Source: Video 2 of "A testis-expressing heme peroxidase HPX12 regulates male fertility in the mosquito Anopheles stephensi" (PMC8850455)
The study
The authors inject double-stranded RNA into the thorax of 1-2-day-old adult male Anopheles stephensi mosquitoes to knock down HPX12, a heme peroxidase of the antioxidant enzyme family, and test what it does in the male reproductive organ and sperm. Control males receive dsRNA against the bacterial gene LacZ.

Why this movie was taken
It belongs to a set of clips comparing the male reproductive organ (testes, accessory glands, seminal vesicle, ejaculatory duct) of control and knockdown males. The organ is dissected fresh in saline, and for sperm recordings pressed gently under a coverslip to release live sperm. The caption does not say which group this clip shows, and no label in the two frames seen does either. Single panel, transmitted light on a compound microscope with a digital camera; no fluorescent marker, so colours report no label. Black side bars are not part of the field. Exact magnification, scale and frame interval are not given; many frames are duplicates.

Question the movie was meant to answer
What do the dissected organ's outline and contents look like, and do any sperm present move, and how?

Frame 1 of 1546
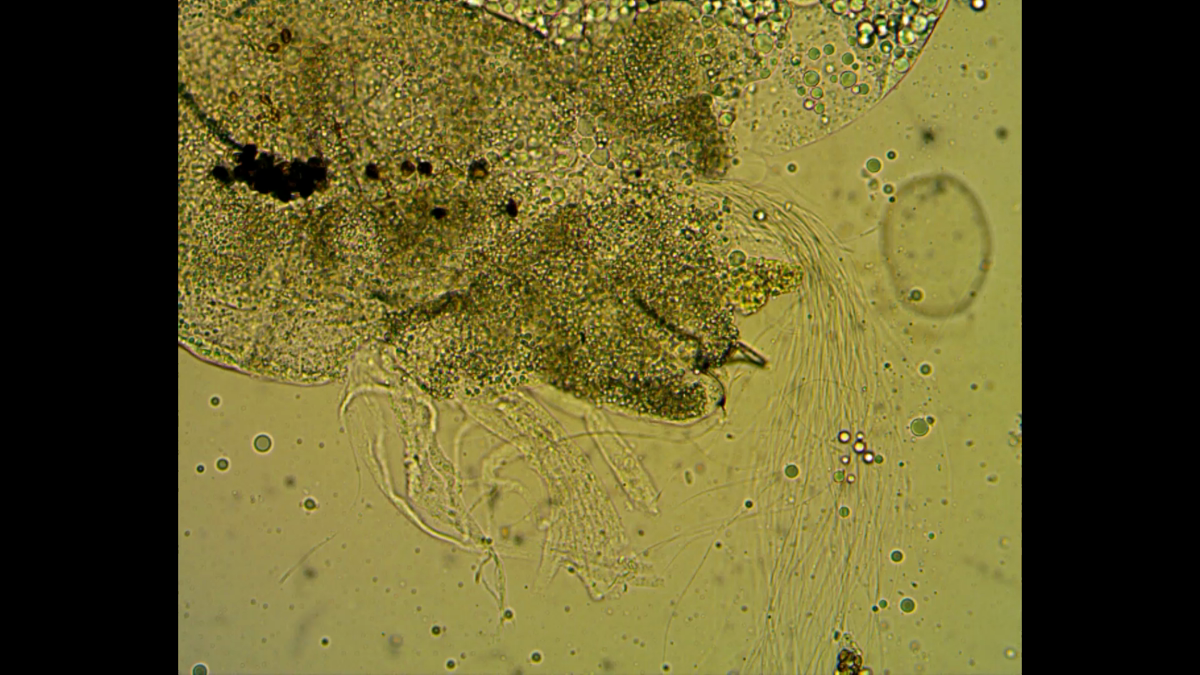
The system is the male reproductive tract of *Anopheles stephensi*. The testes make very long, thread-like sperm in cysts, the seminal vesicle stores mature sperm, and the paired accessory glands load secretory granules that join the sperm in the ejaculatory duct at mating. HPX12 belongs to a heme peroxidase family that helps control reactive oxygen species. Flagella depend on intact membranes and mitochondria, so losing this protection could plausibly harm stored sperm or the glands. The clip's group is not stated, so nothing here can be assigned to the knockdown.

The organ is already ruptured. A sheaf of fine, nearly parallel filaments pours from the broken tissue and fans into the saline, most likely sperm still aligned as they were packed in the testis or seminal vesicle. The main mass is full of small granules, consistent with accessory gland secretion, although adhering fat body could look similar, and the lobe beside it with large refractile droplets may be either. Pale, frayed strips are probably torn muscle or duct wall. The opaque black clump and scattered dark bodies are probably pigment or melanised material, but their origin is uncertain. Filaments are present, yet one still frame cannot show whether they beat; later frames must test that.

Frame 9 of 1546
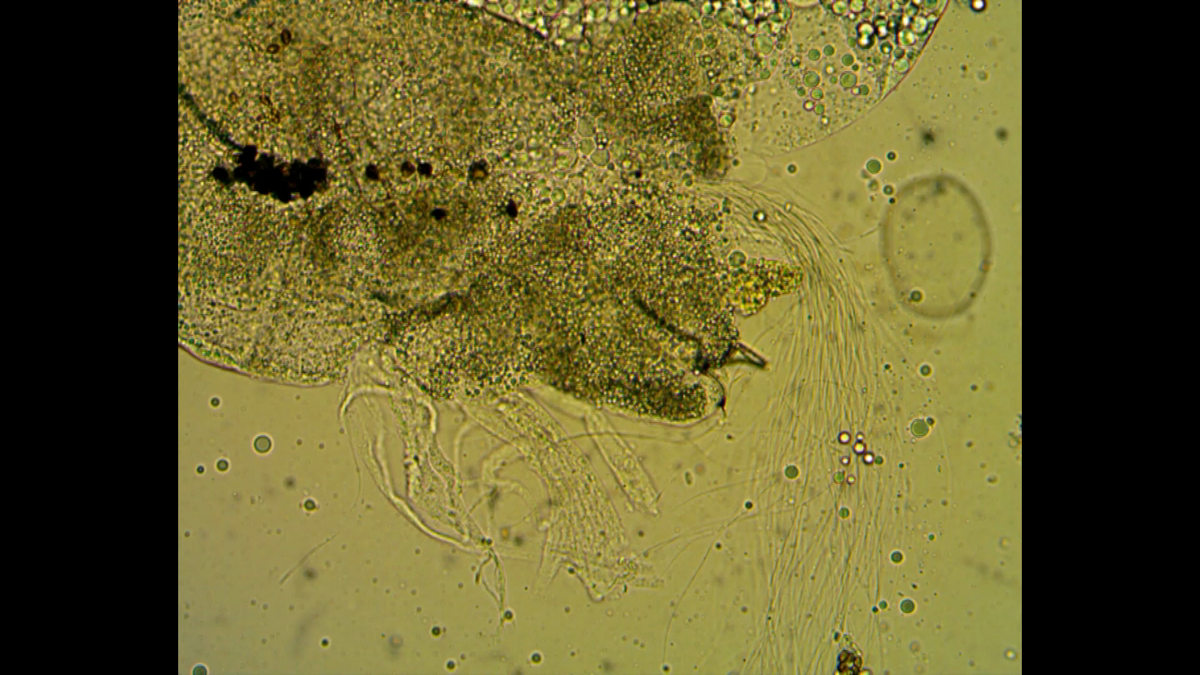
The dissected tract is mechanically at rest over this short stretch. The torn organ keeps its outline with no visible muscle contraction, its granular contents stay packed, and the filament sheaf neither lengthens nor spreads further. Nearby droplets also hold their places, so little saline is flowing and the sperm were probably pushed out by the earlier dissection or coverslip pressure, not by ongoing expulsion.

No travelling bend stands out along the presumed sperm, either in the sheaf or in the looser filaments at its edge; any differences are too faint to separate from frame-to-frame flicker. This does not yet show immotility. Insect sperm flagella can beat many times a second with small waves, tightly aligned tails can hinder one another, and with duplicated frames the real time elapsed may be very short. Quiet but living sperm, damaged sperm and undersampled beating all remain possible, and none points to either treatment group.

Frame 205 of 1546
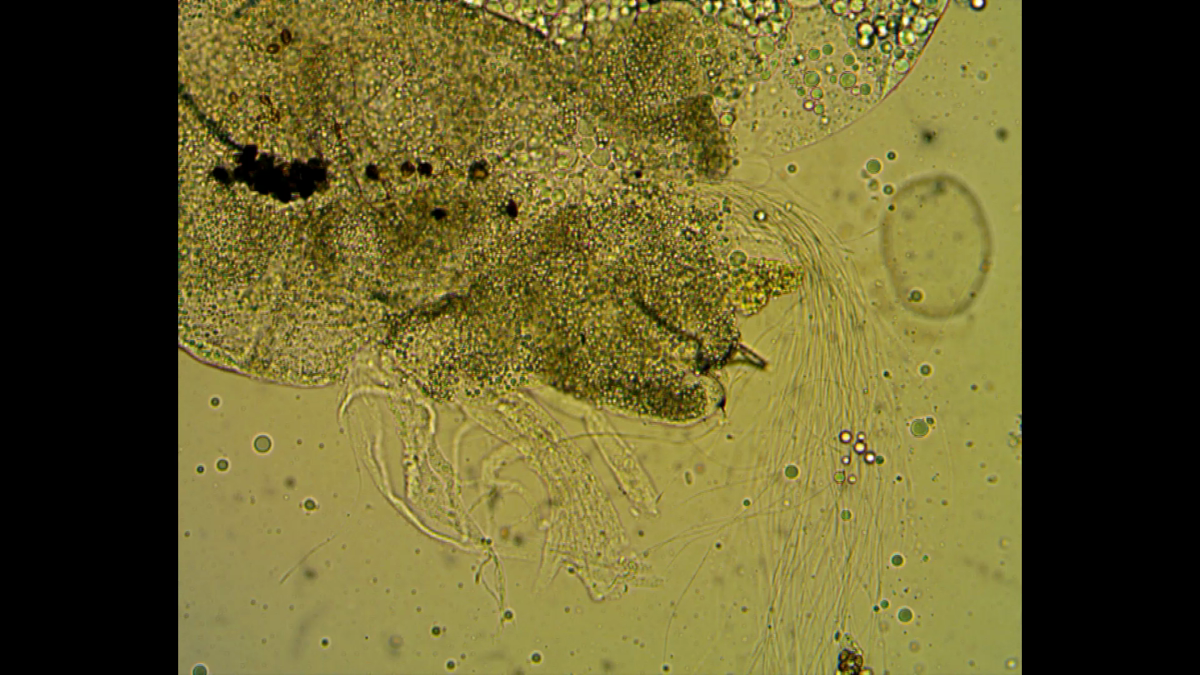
The sperm sheaf moves once, and as a single bundle. Between about frames 55 and 67 its freer part swings sideways, away from the torn strips, carrying the bright droplet cluster and the granular clump lodged in it. The swing grows from almost nothing at the arch near the organ to about a filament's width at the far end, and the sheaf then stays close to its new position while tissue and strips hold still. A bundle hinged at its base was probably nudged by a jolt or released from a sticking point; beating tails should have bent separately and repeatedly.

Small droplets along the sheaf's outer edge also drift, mostly away from the organ, the clearest by about two and a half of its own widths, so a weak current probably runs there. Many others, probably stuck, stay put. Weak beating could add to this but is not needed to explain it.

The organ wall and torn strips show no contraction and no fresh emptying. Granules in the lobe beside the strips creep by less than one granule's width, probably slow settling under the coverslip. No filament shows a clear travelling wave or swims away, so motility remains unproven.

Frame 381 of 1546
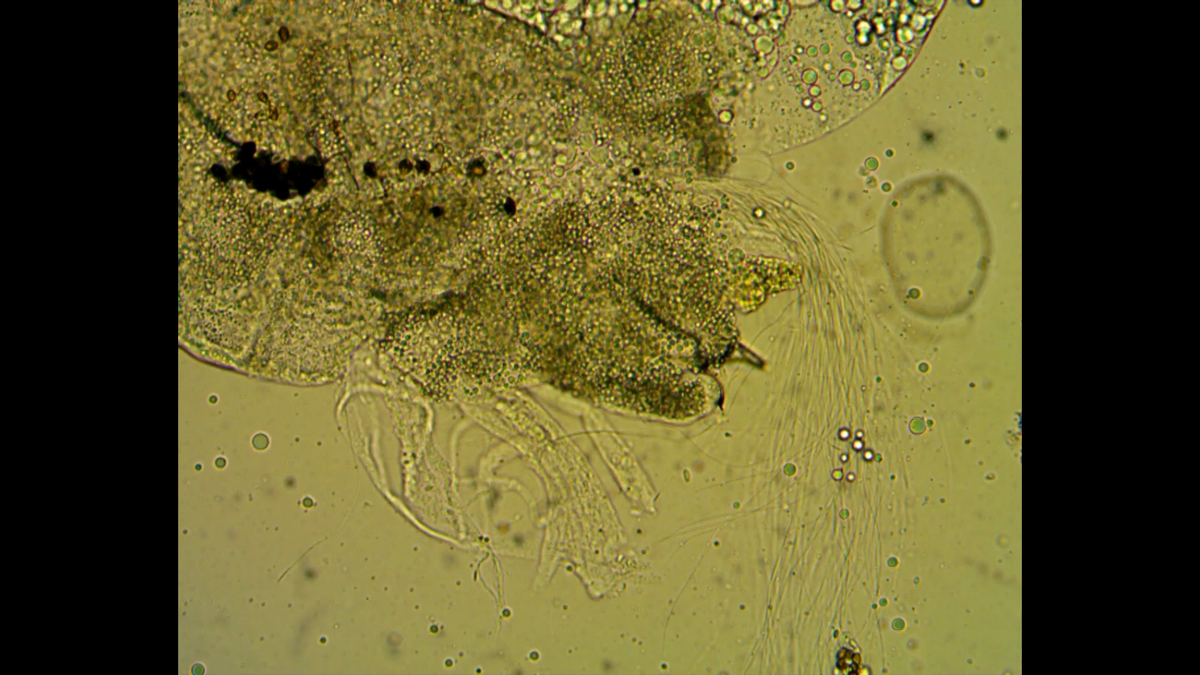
The tract shows no contraction or fresh release of contents: its margin, torn strips and packed granules stay in register apart from a slight shift shared by the whole field. A thin, dark, branching tube comes into view beside the black clump, then partly fades. Droplets across the field change their rims at the same time, so this is refocusing through the tissue's depth, not growth or movement. The tube is probably a trachea, the air-filled branches that carry oxygen to insect organs, though a fold or cuticle fragment is possible.

The sperm sheaf remains anchored and spread as before. After allowing for the shared shift, a minority of small droplets near its outer edge keep drifting, mostly away from the organ and some by more than their own width, while the bright cluster among the filaments keeps its arrangement. The common direction fits the weak current along the bundle better than separate nudges from tails, though faint beating could add to it. Refocusing makes filament shapes hard to compare, and no tail shows a followable wave, so motility is still unproven.

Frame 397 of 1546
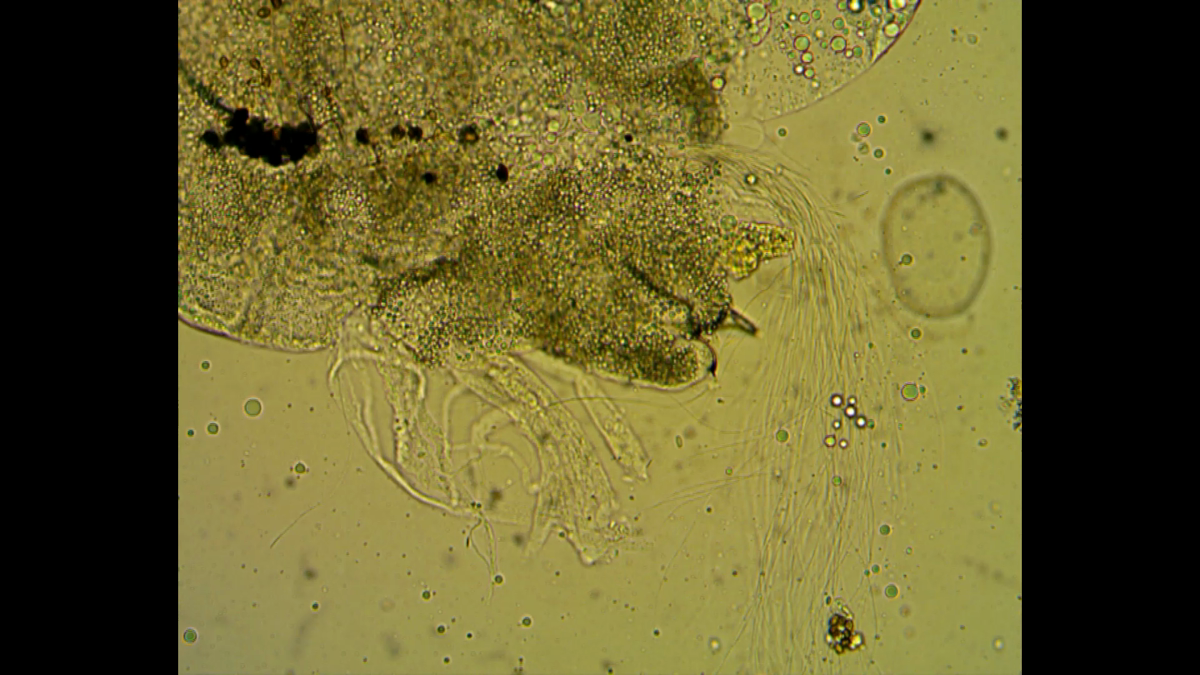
The tract and its sperm sheaf remain mechanically passive. Torn wall, packed granules, black clump, droplets and filaments all travel the same distance in the same direction, so the preparation was moved under the lens; muscle contraction or flow would have deformed the tissue or separated droplets from it. The large oval outline beside the sheaf does not travel with them, so it belongs to the optical path and is not a released cell or bubble in the saline.

With that movement allowed for, droplets beside and within the sheaf keep their places relative to those in open saline. The local displacement suspected earlier is therefore not evident here, which weakens the case for continuous beating, though it does not exclude faint or intermittent activity. A lone filament lying free beyond the torn strips, possibly a single sperm, also keeps its gentle curve. Even without crowded neighbours it shows no obvious bend, but motion blur and coarse sampling could hide small, rapid waves.

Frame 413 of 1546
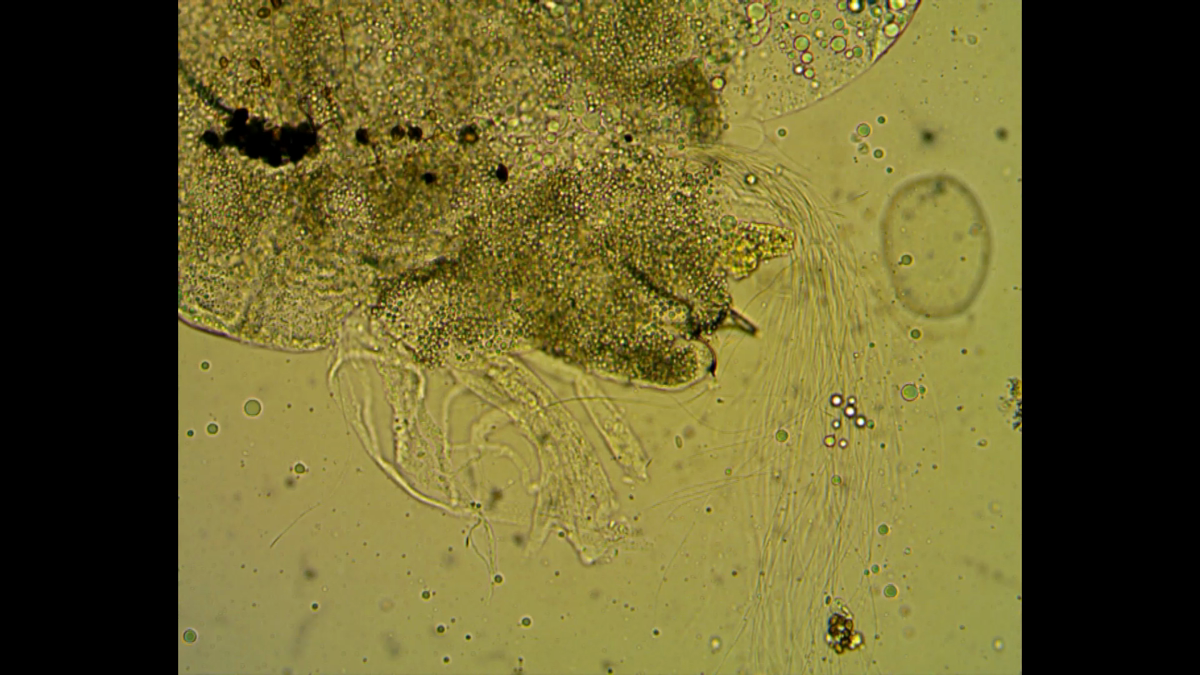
The system stays mechanically quiet over this short interval. The torn wall, packed granules, black clump and frayed strips keep their places, so the tract muscle is not contracting and no new contents are being pushed out. With the preparation now at rest under the lens, the comparison is cleaner than the last one.

The sperm sheaf also holds its fan shape, and the lone filament beyond the torn strips keeps its curve. One or two droplets along the sheaf's free lower edge may have shifted by a small fraction of their width, while those in open saline did not. That is the same place as the earlier suspected disturbance, but it is near the limit of what can be resolved, and thermal jostling or slow settling would explain it as well as weak flagellar beating. No tail carries a visible bend or advances, so vigorous swimming is not evident here, while faint or undersampled beating remains possible.

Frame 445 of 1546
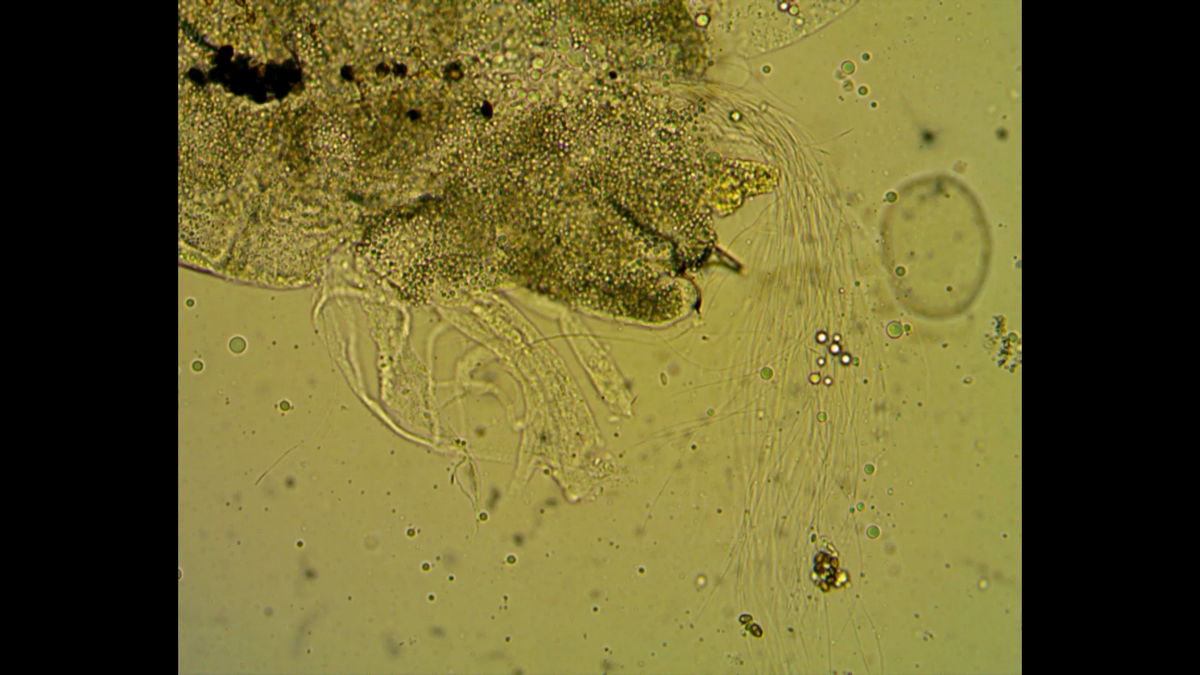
The tract and its sperm remain mechanically passive while the preparation is moved under the lens in two steps with a pause between. Torn wall, black clump, cluster of bright droplets and saline droplets all travel together by nearly the same amount, so the muscle is not contracting, the contents are not draining, and the loose filaments are not being dragged by flow.

The move brings more of the presumed sperm sheaf into view. The filaments run on well past the brown granular clump lying among them, separating and splaying as they go, which fits very long flagella freed from tight packing. Even there, where neighbours should hinder them less, no tail carries a clear bend or swims off. One droplet at the sheaf's edge departs very slightly from the shared motion, too little to be credited to beating. The lone filament also keeps its curve. Vigorous motility therefore looks less likely for the sperm seen, though small, rapid waves could still be missed.

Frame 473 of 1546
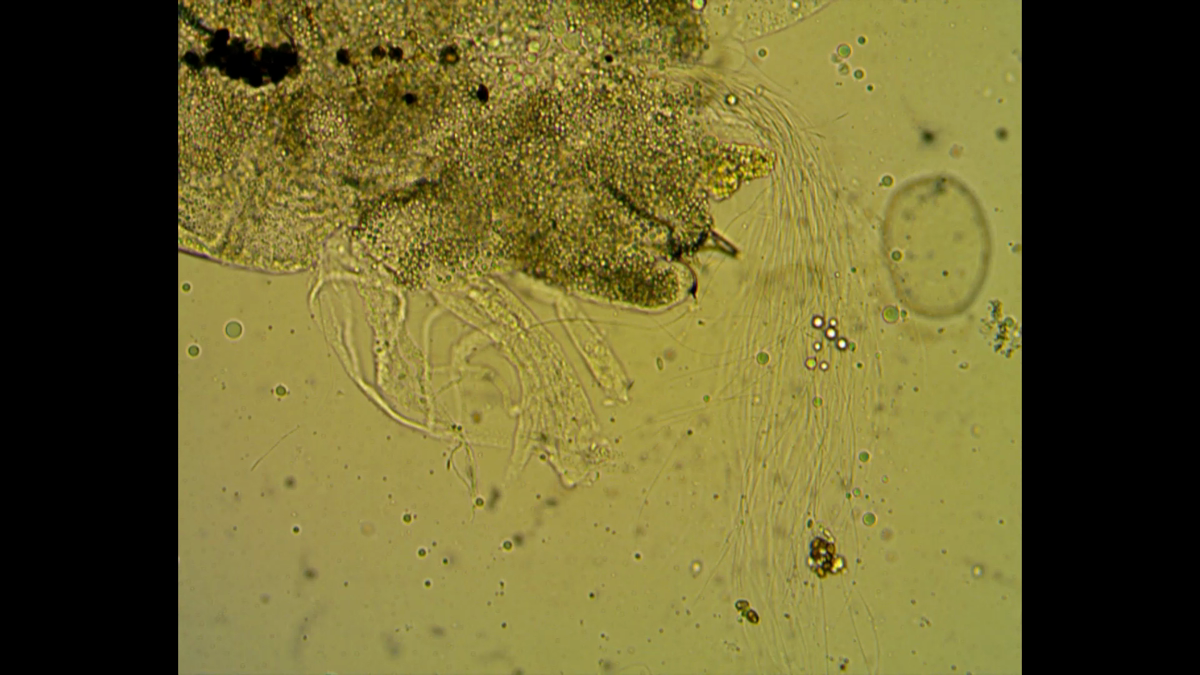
The tract and its released sperm respond only as passive material, carried along as the preparation is moved again in short steps with pauses. Torn wall, black clump, bright droplet cluster and the granular clump within the sheaf travel together. Structures farther from the organ move slightly less, but droplets in open saline show the same difference, so it is not the sheaf stretching or its tails working.

The presumed sperm stay splayed around that granular clump without being swept aside, and the droplets among them keep their arrangement. This adds to the case against steady, vigorous beating. The slight departure of one edge droplet noted last time has not grown into a trend. A curved loose filament between the torn strips and the sheaf is easier to see now, more likely through a small focus change than new movement. The isolated filament still keeps its curve, so any beating is weak, intermittent or too fast for these samples.

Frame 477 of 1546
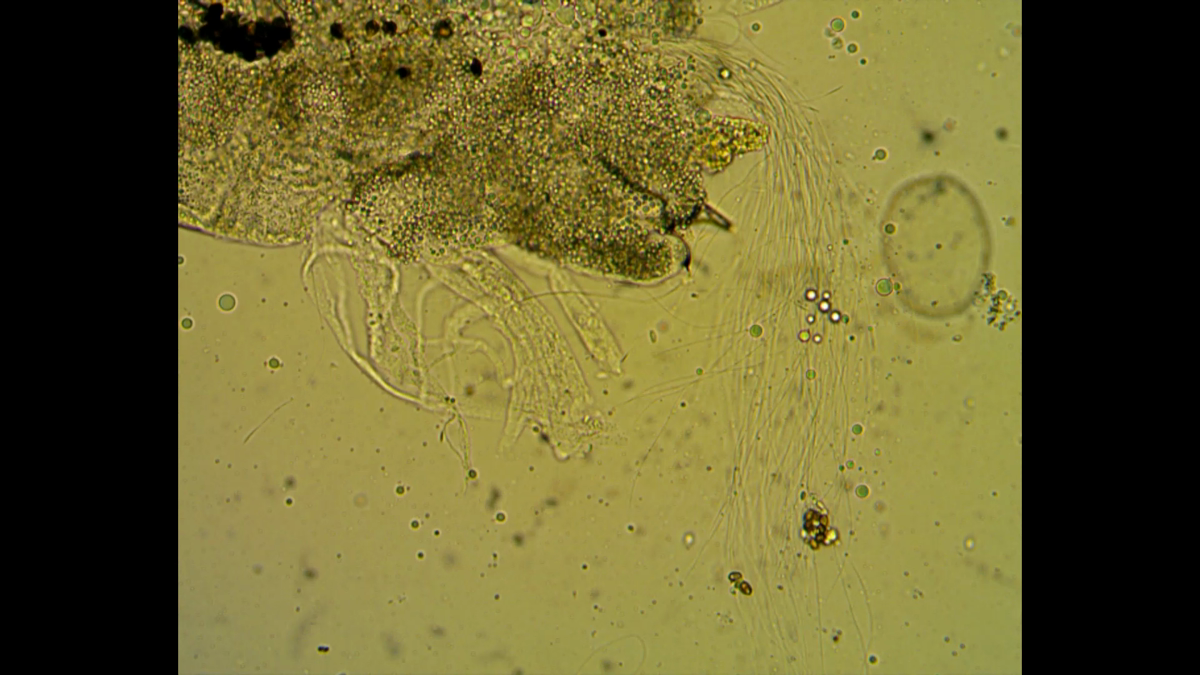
The tract and its released sperm remain passive, caught just before and just after one quick shift of the preparation. Torn wall, granular contents, sheaf, bright droplet cluster and saline droplets all travel equally, so the muscle is not contracting and no sperm are streaming out. The small difference between near and far structures in the last move does not recur, which suggests it came from the handling and not from the tissue.

The sheaf and the long curved filament between the torn strips and the sheaf keep their shapes across the shift, but this interval holds only two distinct images, so it cannot test for beating. The move also exposes a thin filament curved into an open loop, lying apart from the sheaf, possibly a single sperm. Insect sperm can loop when beating, when membranes or osmotic balance are disturbed, or simply by folding as they settle; one shape cannot separate these. It is worth following, because it has few neighbours to restrain it.

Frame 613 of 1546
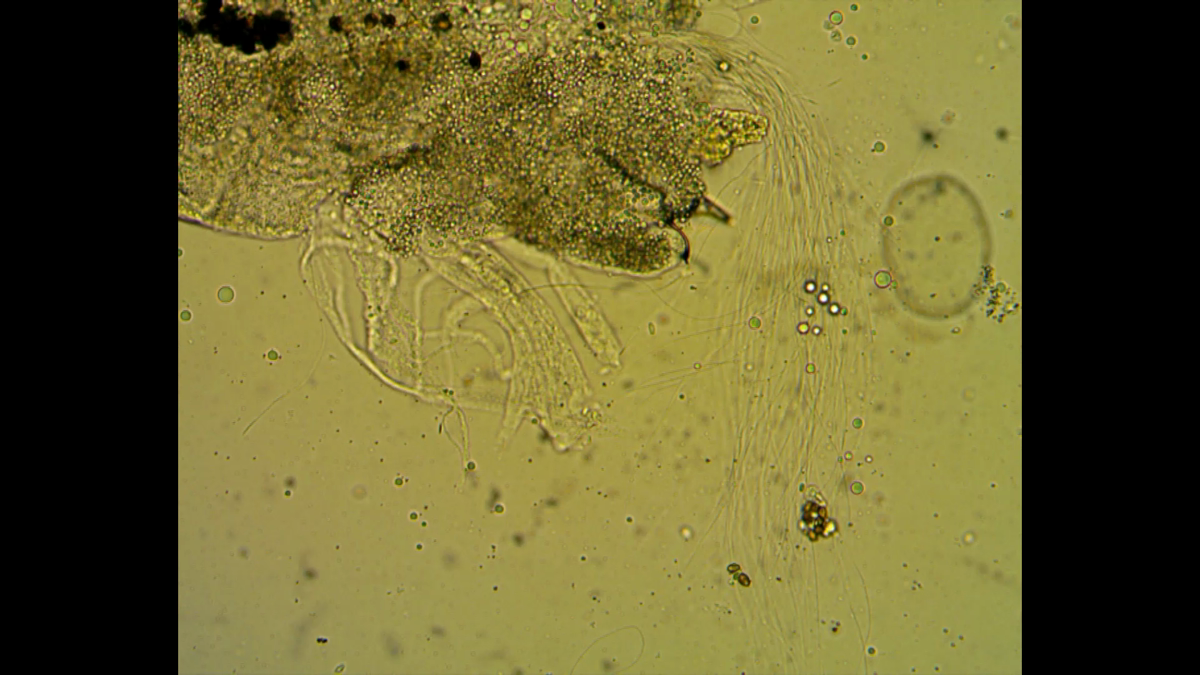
The tract and its released sperm remain passive, even over this longer stretch. Focus passes through the tissue and returns, with a slight shared shift, so granules that blur and sharpen are at different depths and are not being secreted. The torn wall and packed contents end in register, without contraction or fresh emptying.

The most useful evidence comes from filaments with few neighbours. The open loop keeps its shape, and the curved filament crossing the torn strips returns to nearly the same course, so neither has swum, coiled further or relaxed. The lone filament beyond the strips can now be followed much farther along a gentle curve; earlier notes judged only part of it, and the added length probably came into focus, not from growth.

Two droplets at the sheaf's edge end slightly displaced in different directions relative to the shared shift. Weak beating could nudge them, but drift or thermal jostling suffices. Progressive swimming now looks unlikely for these sperm, though rapid, small waves could still escape sampling.

